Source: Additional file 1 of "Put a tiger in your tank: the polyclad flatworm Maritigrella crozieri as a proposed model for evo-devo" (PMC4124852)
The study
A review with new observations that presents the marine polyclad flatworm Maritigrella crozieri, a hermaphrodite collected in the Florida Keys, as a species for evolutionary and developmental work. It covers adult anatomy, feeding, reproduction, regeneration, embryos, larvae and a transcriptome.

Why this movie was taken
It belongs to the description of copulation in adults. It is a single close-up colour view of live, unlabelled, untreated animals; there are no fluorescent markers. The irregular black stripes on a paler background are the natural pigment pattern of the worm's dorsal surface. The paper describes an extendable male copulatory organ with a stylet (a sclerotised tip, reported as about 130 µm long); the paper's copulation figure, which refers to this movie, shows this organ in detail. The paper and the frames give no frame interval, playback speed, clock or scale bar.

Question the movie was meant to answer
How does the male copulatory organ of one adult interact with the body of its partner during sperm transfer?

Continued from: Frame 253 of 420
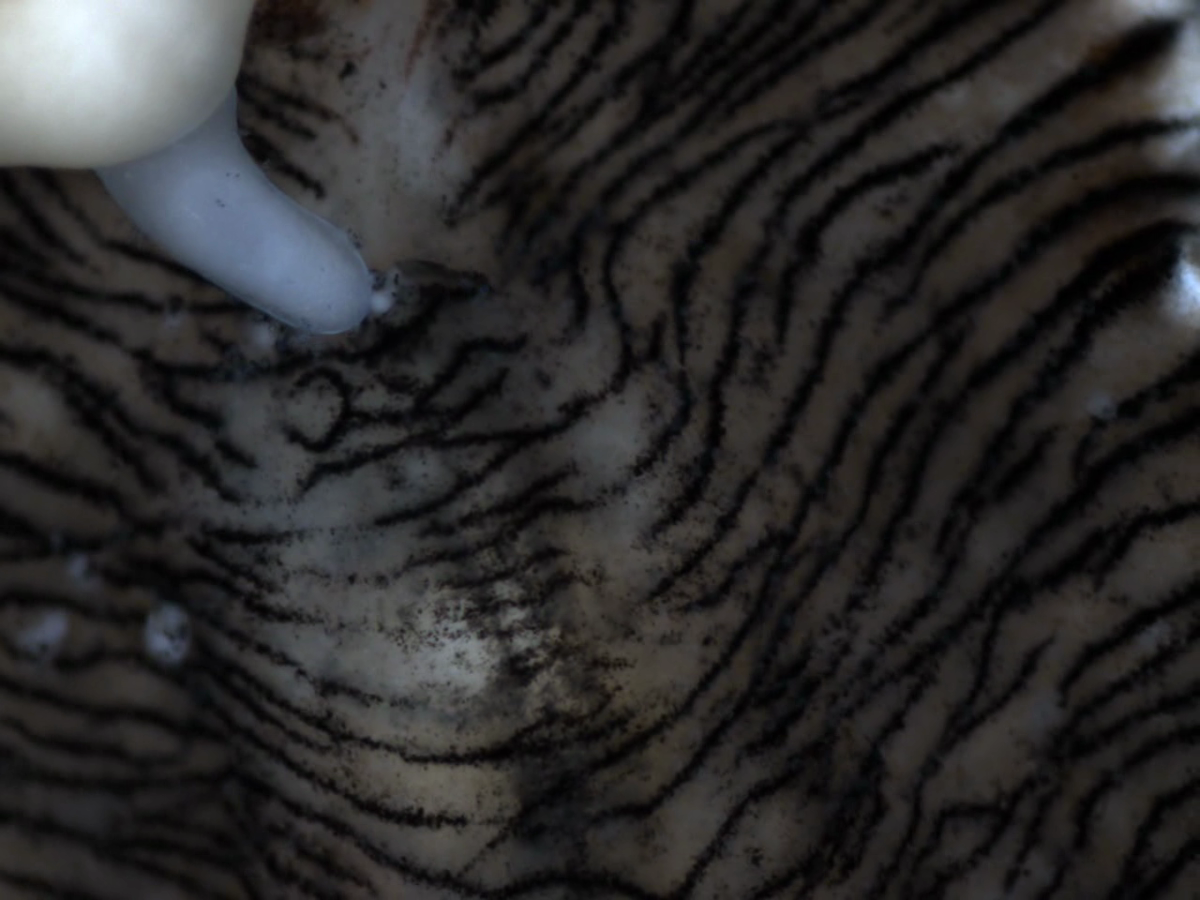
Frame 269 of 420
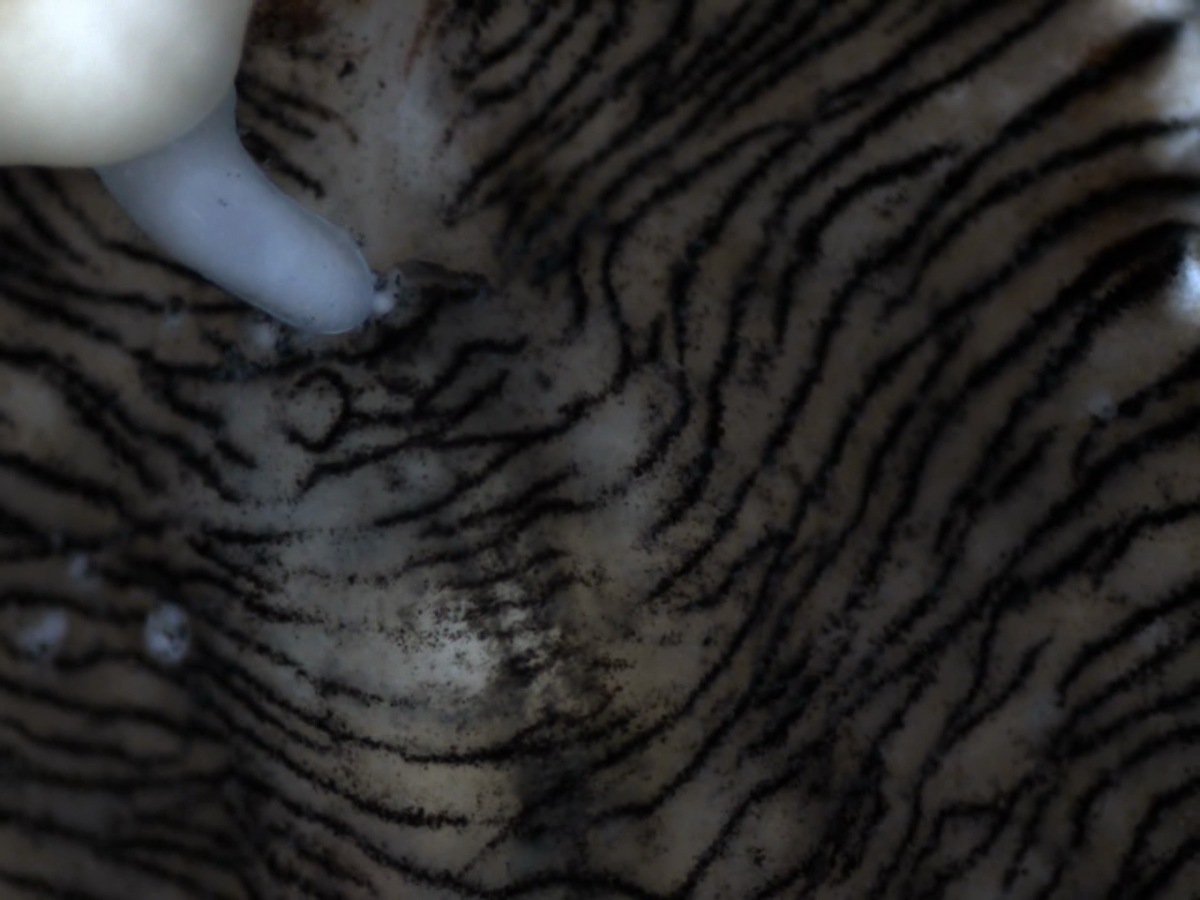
The male organ goes on holding its contact while the slow unloading nearly stops. The base leaves about the same length of shaft uncovered and the bend persists, so the donor seems to be holding a partly relaxed posture, between the earlier push and a withdrawal.

The blunt tip edges very slightly farther toward the droplet, and both the droplet and the grainy clump behind it move along by the same small amount while the looped stripes stay put. Droplet and clump moving as one suggests that the droplet sits on the partner's skin or belongs to the clump, and that the tip is pressing against it rather than carrying it away. A small rise in fluid pressure or a muscle adjustment could drive so slight a shift, and I would not call it a new stroke. The rest of the partner's body wall shows little change, and sperm transfer remains unseen.

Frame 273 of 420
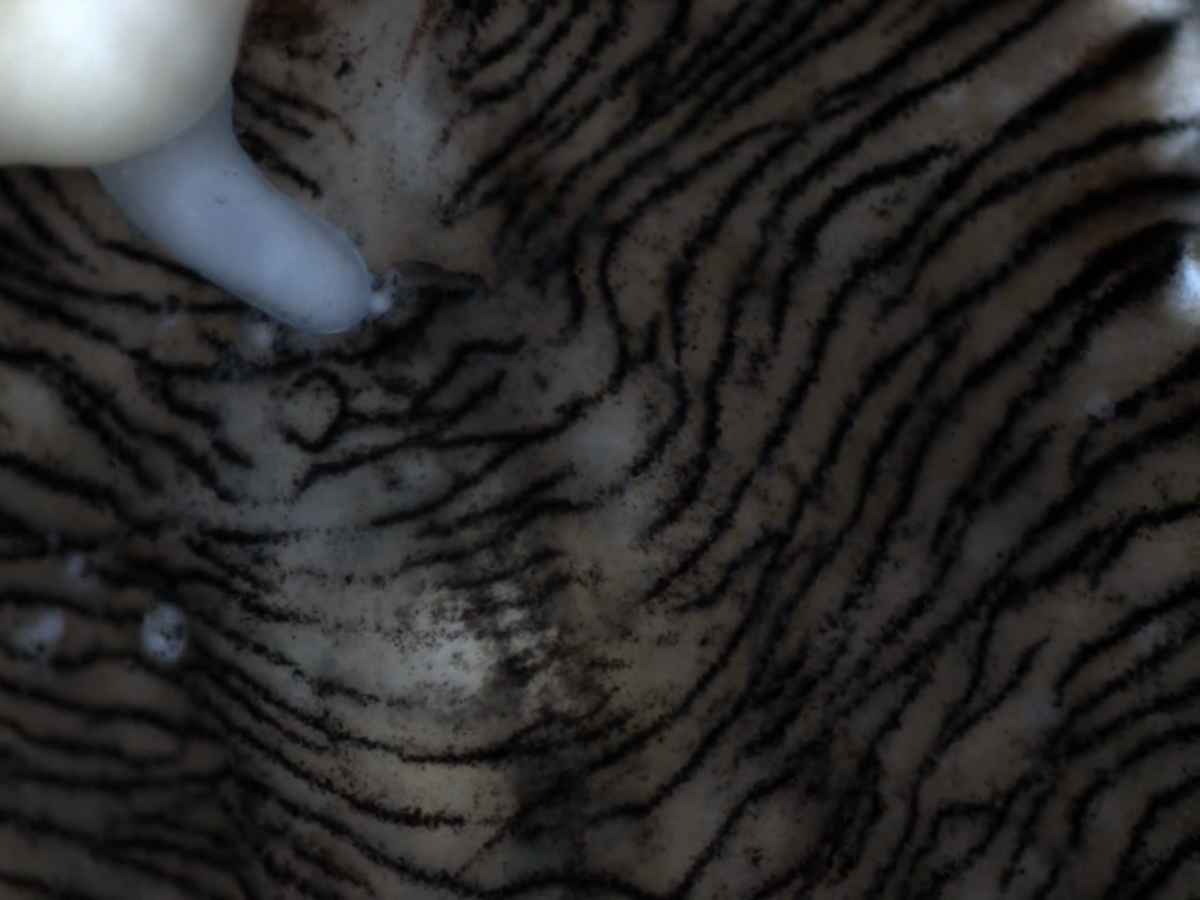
The male organ made no detectable movement of its own over these four frames, so the hold continues. Its base, shaft specks, blunt tip and droplet shift together with the looped stripes and the partner's distant pale spots, which means the pair or the view drifted while the bend and the uncovered length of shaft stayed the same. The possible slight advance of the tip toward the droplet has not grown, so it remains too weak to count as a stroke.

The partner is also quiet away from the contact. The stripes running out from the contact area keep their spacing and curvature, so its body-wall muscle shows no wave of contraction or stretching across this part of the back. That fits a partner that is not visibly struggling or crawling off, at least over so short a step, but it cannot separate resting contact from hidden sperm transfer.

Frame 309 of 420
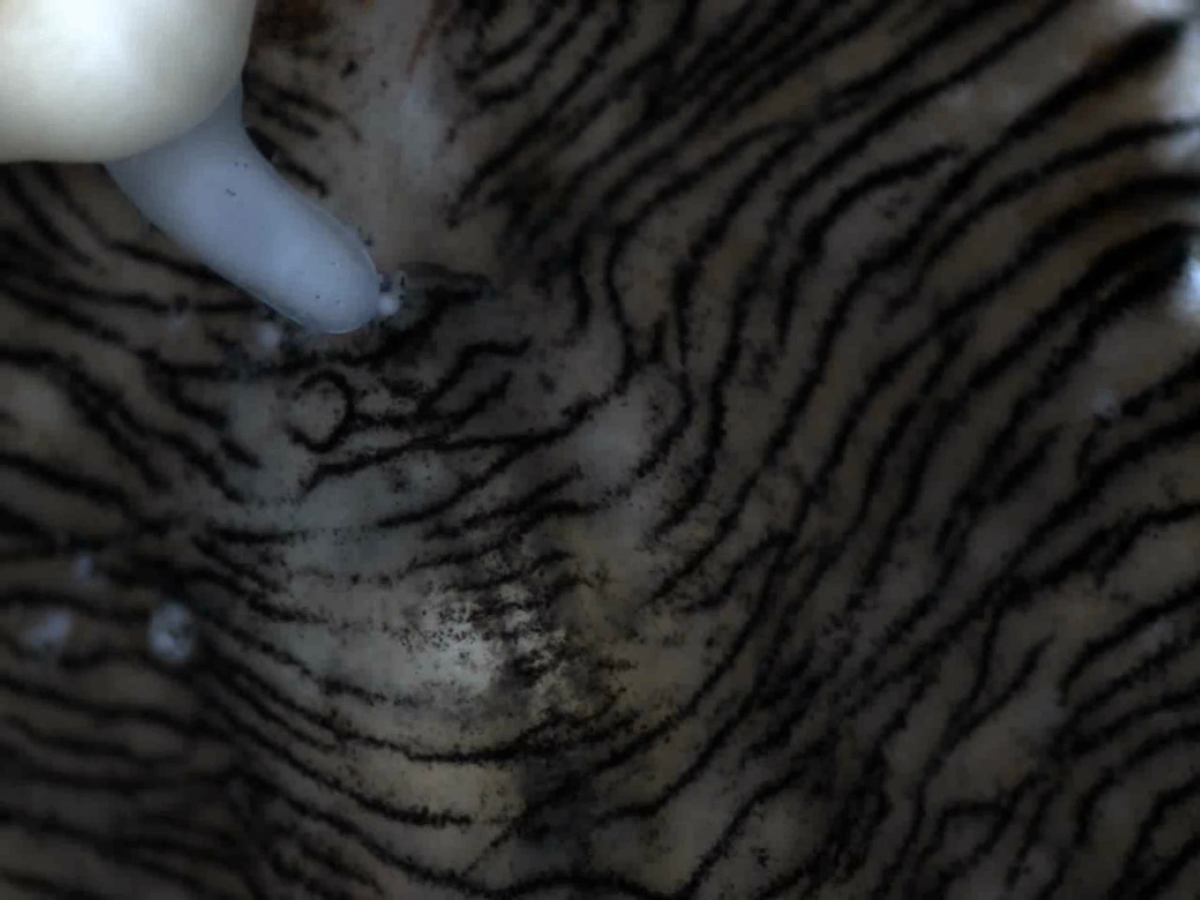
The donor draws the upper part of the male organ back a little while the tip keeps its contact. About midway through the interval the base and the specks on the upper shaft move back together, by about a tenth of the shaft's width, whereas the blunt end stays beside the droplet. The partner's pale spots do not share this, so it is a real partial retreat of the upper shaft rather than drift. The shaft is now straighter than before, which fits further release of the push against a tip that is still held or pressed at the skin.

Specks on the upper shaft and near the tip lie very slightly farther apart. In a tube that extends by turning inside out, new surface would probably appear at the end instead, so this looks more like stretching, straightening or a change of tilt than eversion. Movement of the stylet or of fluid inside cannot be excluded.

Sharper detail brings out more specks near the tip, but the droplet and grainy clump do not grow. The partner's skin beside the contact moves only slightly, with no pit or flinch, and sperm transfer remains unseen.

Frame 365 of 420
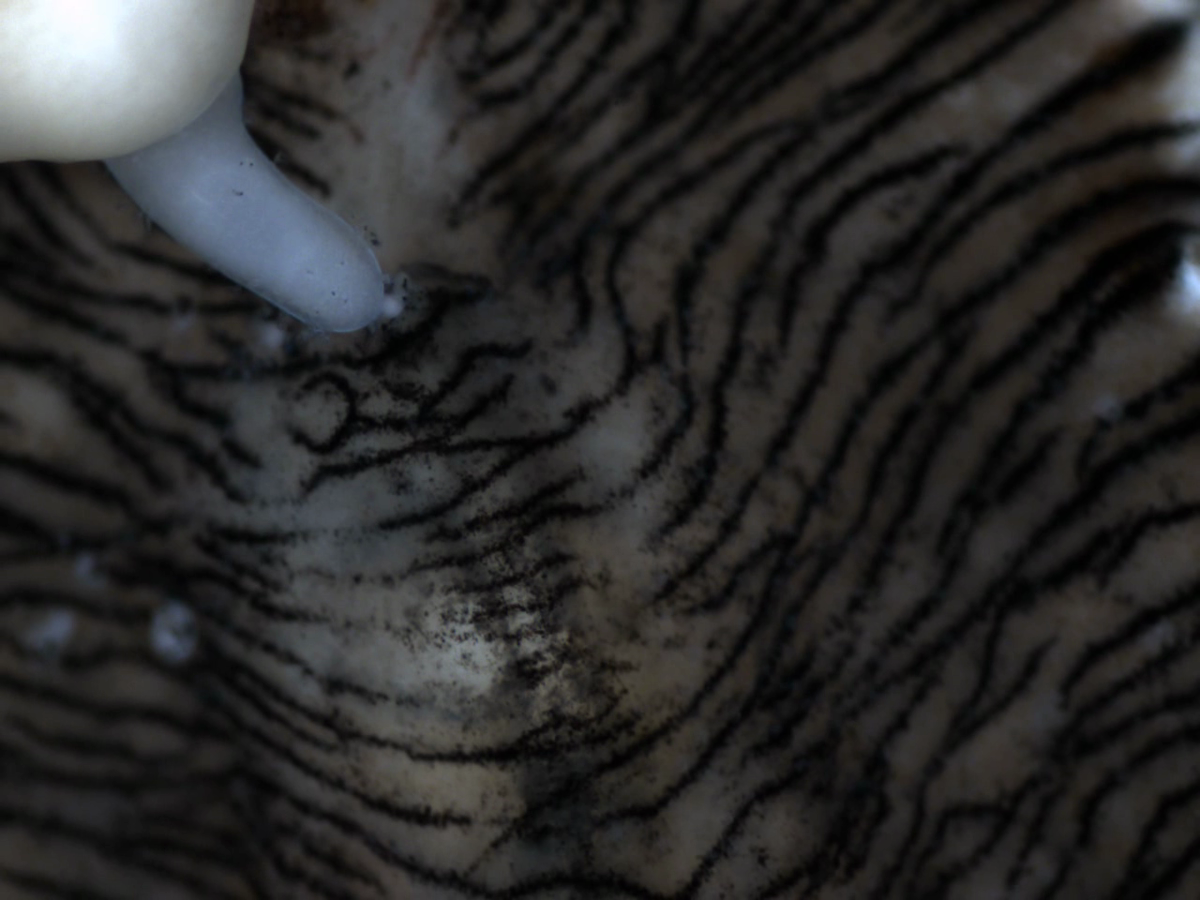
The male organ still holds its contact and neither strokes nor withdraws. Its blunt tip and droplet stay together above the looped stripes, and the base leaves about the same length of shaft uncovered. Specks on the shaft creep sideways toward the droplet, those near the tip at least as much as the upper pair, while the outline of the tip does not advance. The surface is therefore sliding under a fixed outline, which fits a slight roll of the shaft about its long axis under uneven muscle tone better than a deeper bend, and it does not establish eversion.

Sharper focus brings back the dark grains and clear rim along the shaft, so the probable mucus coat is still in place. The partner's stripes and pale spots nearly keep their spacing from beside the contact to its far margin, so its body wall shows no clear contraction or withdrawal; the changed glare at that margin follows focus. The droplet has not grown, so sperm transfer remains unseen.

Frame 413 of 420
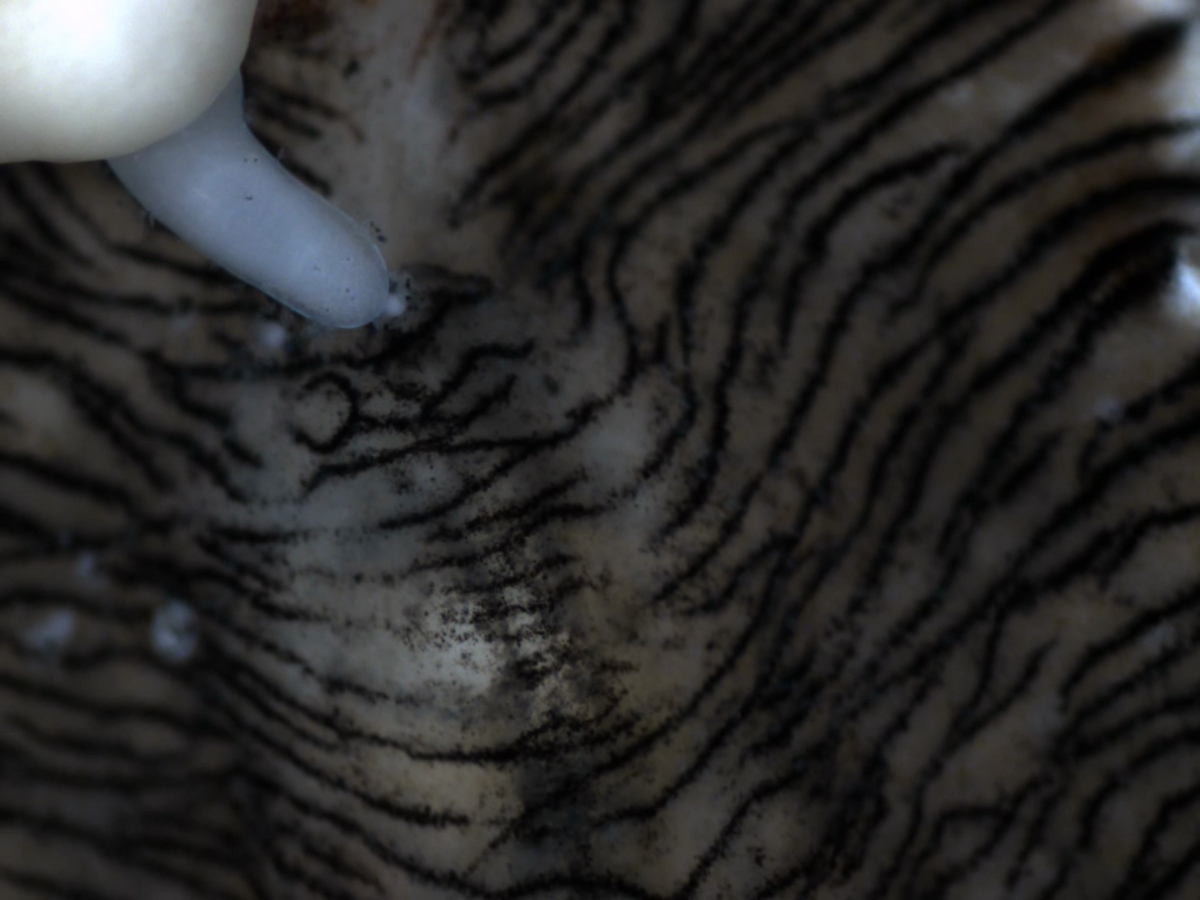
The male organ holds its contact through this interval, with a slight adjustment in the later part and no withdrawal. Specks along the whole shaft, near the tip as well as higher up, shift sideways toward the droplet, while the base and the leading edge of the tip stay almost where they were. The hint of a slight roll in the last note gains support, since a deeper bend would have moved the outline too. Muscles in the shaft wall could do this by shortening unevenly around a pressurised core. The lower edge of the blunt end also draws very slightly away from the looped stripes, leaving the pale spot on the skin in full view.

The droplet and the grainy clump beside it shift together, by only a little, even though the shaft's surface moves farther. The droplet is therefore staying with the clump on the partner's skin rather than travelling with the organ's surface, and it neither swells nor spreads. The partner's stripes do not dimple or crowd anew around the tip, so this looks like a small postural adjustment, with penetration and sperm transfer still unseen.

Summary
Each worm is hermaphroditic, and one presses what is probably its everted male organ against its partner's dorsal epidermis. The organ behaves as a muscular, fluid-filled tube: its swollen base can push or pull while the blunt tip stays in contact. The movie has no clock, and its picture renews only about every fourth frame, so times are frame numbers and very short steps carry little evidence.

In about frames 25–49 the tip slid sideways over the skin by about a quarter of the shaft's width, partly covering a small pale spot. From then to about frame 115 the base advanced and the shaft bowed. After a brief hold near frames 106–125, the base drew back gradually until about frame 340, almost to its starting place; the shaft straightened, specks along it spread about 20% farther apart, and the tip cleared the pale spot. The system therefore probed, pushed, held briefly and slowly unloaded without visibly breaking contact.

The partner's skin moved too. Beside the tip it shifted toward the donor's base by about a sixth of the shaft's width (frames 9–125), then moved back and sideways with the tip (frames 125–413). The shift faded with distance.

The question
The movie answers this partly. It shows force passing between the probable male organ and the partner's dorsal skin: skin next to the tip is displaced as the organ bows and straightens, although the partner's own muscles may contribute. It does not show whether sperm is injected or deposited. The visible end is rounded and lies over the skin, and no stylet, puncture or release appears. The free sweep in frames 25–49 argues against anchoring then. Later the skin moves along with the tip, which pressing, mucus or a shallow, hidden stylet could all explain. The partner neither flinched nor crawled away in view.

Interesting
1. A droplet beside the tip moves with the grainy clump on the partner's skin (frames 9–413), while specks on the shaft slide past both. It keeps its size throughout, so it is probably attached to the skin and was not released during the movie. Similar pale spots lie elsewhere on the partner's back. They may be secretion, earlier deposits or natural skin features; I am fairly sure of the movement and unsure of the contents. Sampling them with a DNA stain would test for sperm.

2. The skin between the contact and the roughened patch shortened by about 3% in frames 125–177, the two ends moving toward each other. That suggests a slow body-wall contraction in the partner, or a change in the height of its back. My confidence is moderate. Filming unmated worms at rest, and the pair from the side, would separate these.

3. The partner's roughened patch shows scattered pigment from the first clear frames (frames 12–413), so it did not arise during the filmed contact. It could be an earlier mating wound, or natural variation. My confidence is low. Photographing isolated worms before and after mating, then sectioning such patches for wounds and sperm, would test this.

